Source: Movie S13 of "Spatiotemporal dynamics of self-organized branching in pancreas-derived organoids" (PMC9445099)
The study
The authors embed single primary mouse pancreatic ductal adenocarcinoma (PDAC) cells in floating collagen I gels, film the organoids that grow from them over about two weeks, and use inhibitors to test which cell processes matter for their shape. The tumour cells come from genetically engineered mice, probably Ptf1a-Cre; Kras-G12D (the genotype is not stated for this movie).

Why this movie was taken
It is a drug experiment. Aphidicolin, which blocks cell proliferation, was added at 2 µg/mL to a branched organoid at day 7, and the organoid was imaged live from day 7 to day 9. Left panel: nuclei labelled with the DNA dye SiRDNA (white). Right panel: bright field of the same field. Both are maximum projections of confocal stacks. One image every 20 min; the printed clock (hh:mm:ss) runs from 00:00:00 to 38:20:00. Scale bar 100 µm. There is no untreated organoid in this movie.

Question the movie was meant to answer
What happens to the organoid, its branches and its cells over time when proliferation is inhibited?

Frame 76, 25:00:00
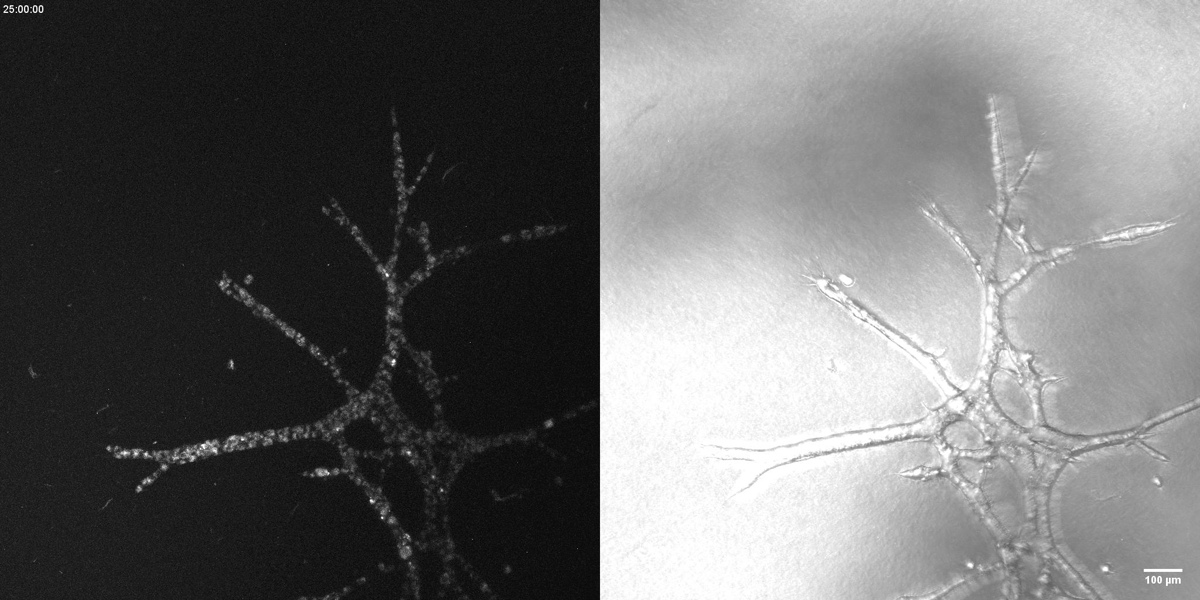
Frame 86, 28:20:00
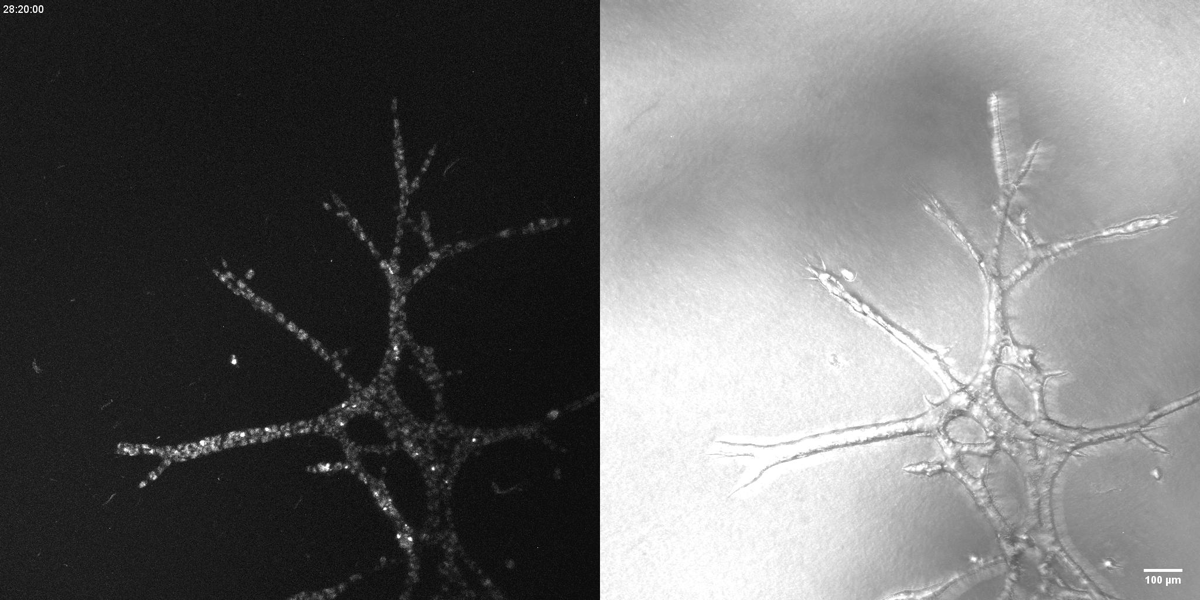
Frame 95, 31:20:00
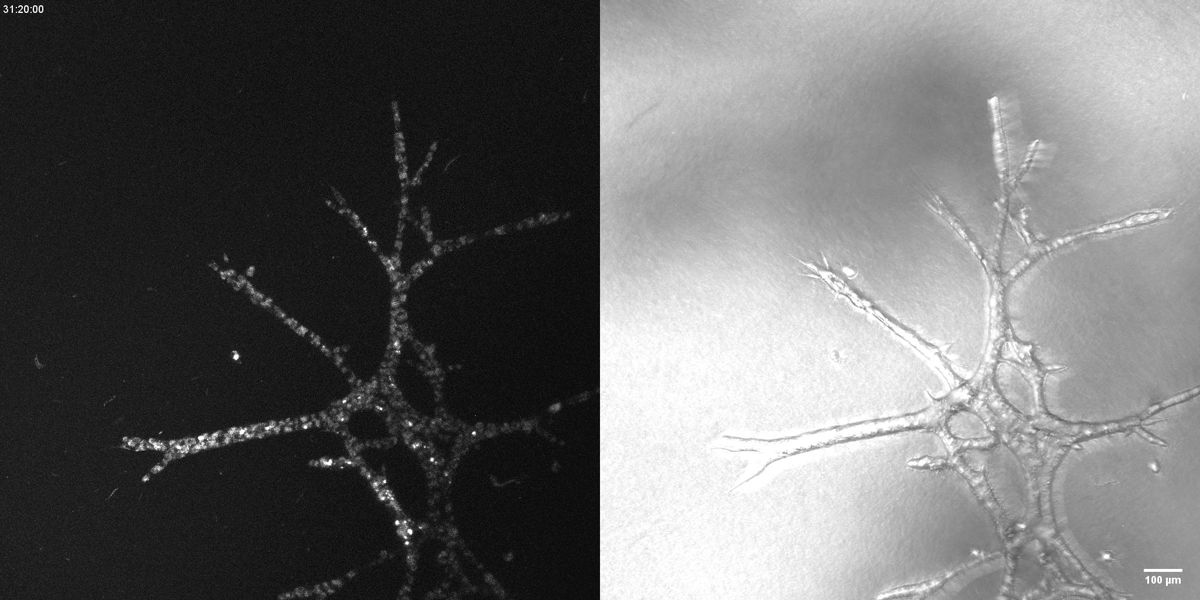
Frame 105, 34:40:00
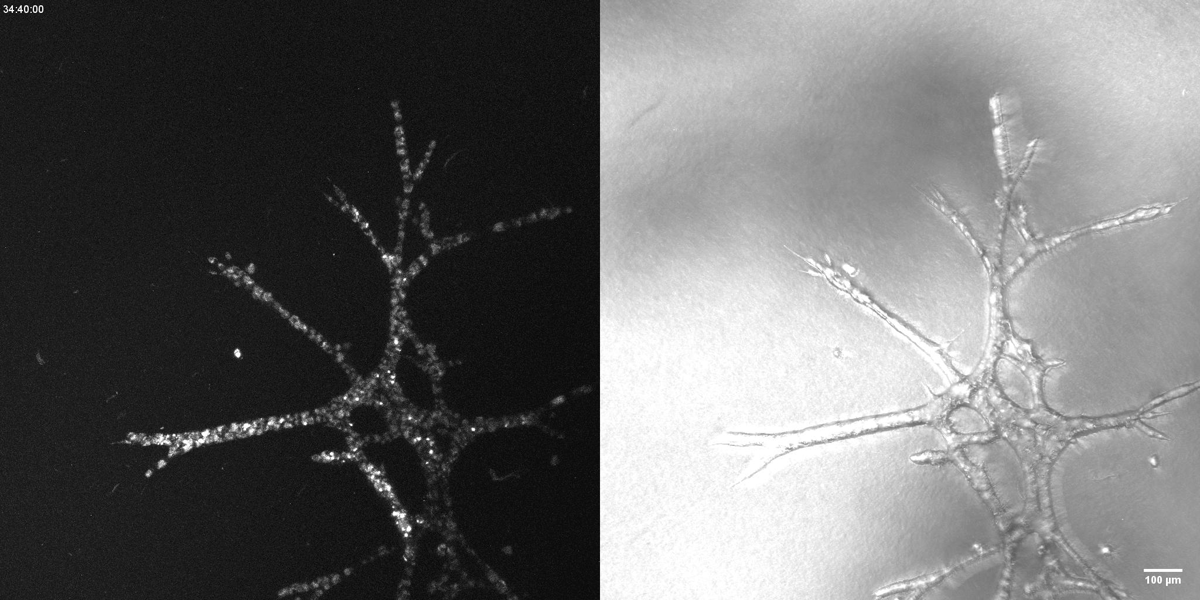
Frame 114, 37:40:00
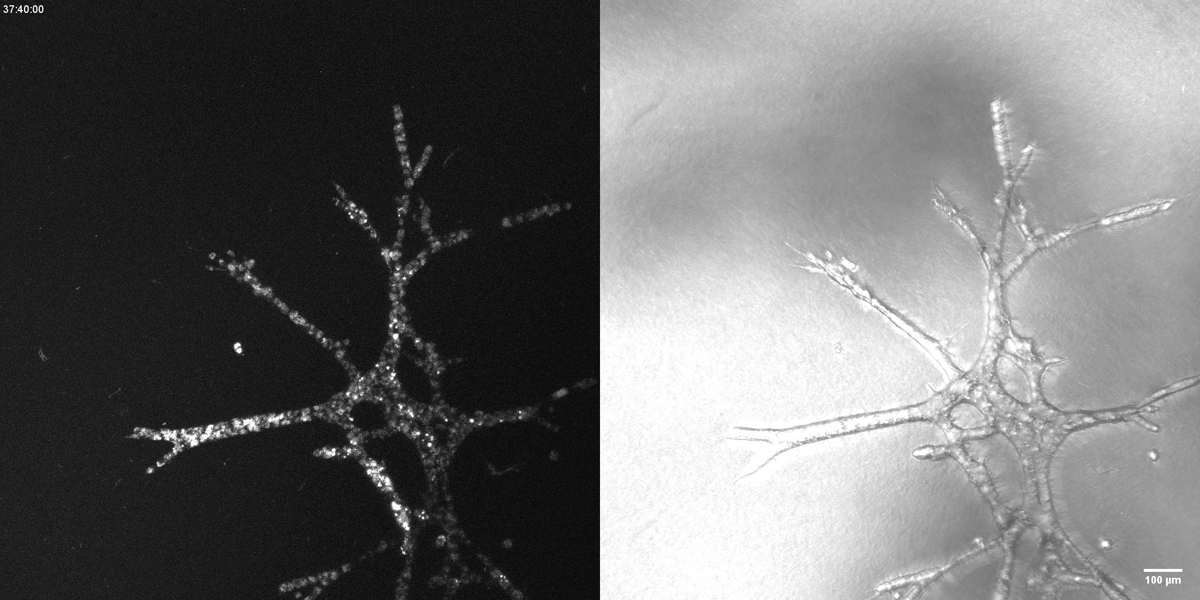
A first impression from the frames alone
A cell pair with no visible link to the tree condenses its DNA in the same few hours as condensation spreads through the tree. Seen: the isolated body stays fairly dim until about frame 79, has one intense SiRDNA spot by frame 83, and has two intense lobes by about frame 109. Bright compact spots multiply in the hub, thick stalk and lower branch over about frames 76-89. Inference: this body has no crowded neighbours and no packed core around it, so near-synchronous condensation points to a shared cue or timer, such as time in aphidicolin, dye dose, light dose or medium exhaustion, rather than to tissue thickness or contact-driven death. The delay between two adjacent lobes suggests that cell-cycle position or chance sets the exact moment. The compact signal could be pyknosis, premature chromosome condensation or a prolonged mitotic-like state; the movie cannot separate these.

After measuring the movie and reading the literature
Isolated cell pair condenses hours apart under aphidicolin
Two touching cells alone in the gel beside a drug-treated tumour organoid become compact and bright one after the other, about eight hours apart; only the first coincides with a rise in bright nuclei in the organoid's hub, so this one pair is no evidence for a shared clock.

What could not be tested comes first: there is no death marker, vehicle arm or dye-free arm, and only two detached bodies can be followed in this movie. Cause and mechanism are therefore inference.

A small body of two nuclei sits in the collagen, about 140 µm in projection from the nearest tree nuclei. The first reader saw one nucleus, then the other, become intensely bright, and took the first event's match with the tree as a sign of a shared cue or timer.

The brightening is real. Between 26.0 and 27.3 h the first nucleus shrinks and its peak doubles, from 98 to 208 grey levels above background. Its neighbour stays near 110 until about 33 h, then does the same by 35.3 h. Focus or dye uptake would not pick one nucleus and spare the one touching it; when the body's signal jumped 40% at 25 h, the tree's rose only 5%. The condensed state lasts to the end, with a fragment and debris beside it. This looks like apoptosis-like death.

The hub also changes at about this time. Corrected for rising dye signal, outlying bright spots there go from three at about 24.5 h to about ten at 27 h. The first nucleus and the hub do coincide.

The rest does not fit a common onset. A bright body that later fragments is in the upper stem by 16 h. Bright outliers in the thick stalk build up from about 10 h with no burst in the window, and the diagonal branch has almost none. One of the pair's two nuclei misses the window by hours. A second detached pair never condenses, staying at 2-3 times the median contrast against 6-7 for the first body; it is a weaker comparison, because it lies within about 9 px of the branch in those hours. So 1 of 2 bodies, and 1 of 2 nuclei in it, match. What survives is modest: contact with the tree does not seem necessary for this change.

Controls are weak. Two detached bodies in the untreated day 11-13 movie stay uncondensed, but saturation prevents matched counts, and the untreated day 7-8 movie ends too early. Batimastat-treated tissue has compact bright spots from its start, and SiR-Hoechst provokes DNA damage responses.

The source paper states that cell death occurs in this movie; the figures opened show branching, thinning and growth instead. Cell-to-cell scatter in time to death is known for other drugs. I judge this an ordinary case of scattered death, and the shared-timer reading unsupported.

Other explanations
1. Shared cue or timer giving a common onset (drug time, dye, light, medium): for, lobe 1 and the hub rise coincide within about 1-2 h; against, 7-8 h between touching nuclei, earlier stem and stalk spots, diagonal branch and second pair unaffected. As a sharp timer about 8%. A gradual hazard from the bath is compatible and cannot be separated from the best reading.
2. Dye or light toxicity as main cause: SiR-Hoechst induces DNA damage responses well below 1 µM; dyed untreated Movie 4 shows no similar late burst in the frames viewed, but age and display differ. About 15% as main cause; may act together with the drug.
3. Mitotic arrest or premature chromosome condensation: against, 11 h condensed with a fragment and debris, no division. About 8%; death following such a state is not excluded.
4. Focus, depth or dye uptake alone: against, one lobe changes while its neighbour does not, area shrinks, and the tree changes about 5% when the body jumps 40%. About 3%. The slow rise before frame 75 is probably dye uptake.
5. Death from lack of attachment: against, the second pair survives and attached cells also condense; but n = 2 bodies and the second pair nears the branch. About 7%.
Percentages overlap, since causes 1, 2 and 5 can each lead to the death in the best reading.

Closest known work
Nearest opened: PMC9445099 (source, keyword passages): the same movie, cell death under aphidicolin stated; left over is only the timing in one detached pair. PMC2481267 (opened by keyword): 10 µM aphidicolin and apoptosis in U-2 OS cells at 24 h, role of H2AX; two-dimensional cells, no per-cell timing. PMC6303304 (opened by keyword): time to death of single leukaemia cells under vincristine or daunorubicin, depends on cycle phase for vincristine, strongly correlated between sisters; different drug, cells and setting. If our two cells were sisters the 7-8 h gap would not illustrate that correlation, but kinship is unknown. PMC5962532 (opened by keyword): SiR-Hoechst DNA damage responses. PMC10509460 (abstract only): light- and dose-dependent SiR-DNA damage. Six searches in titles and abstracts found no detached-cell timing beside an aphidicolin-treated organoid; a weak test of absence.

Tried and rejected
A first crop was misplaced and empty. Absolute-threshold counts rise partly with dye brightness, so they were renormalised to the frame median; that detector does find lobe 1 (6-7x). It loses range in Movies 4 and 12, where its zeros are a display effect and are not used. My first draft used the second pair as the strongest counterexample; the gap measurement shows it close to the branch in the key hours, so it was downgraded. An early one-to-two change at about frames 17-20 may be a division or two overlapping nuclei, undecided. Faint curved objects at the left edge do not change and look like debris.

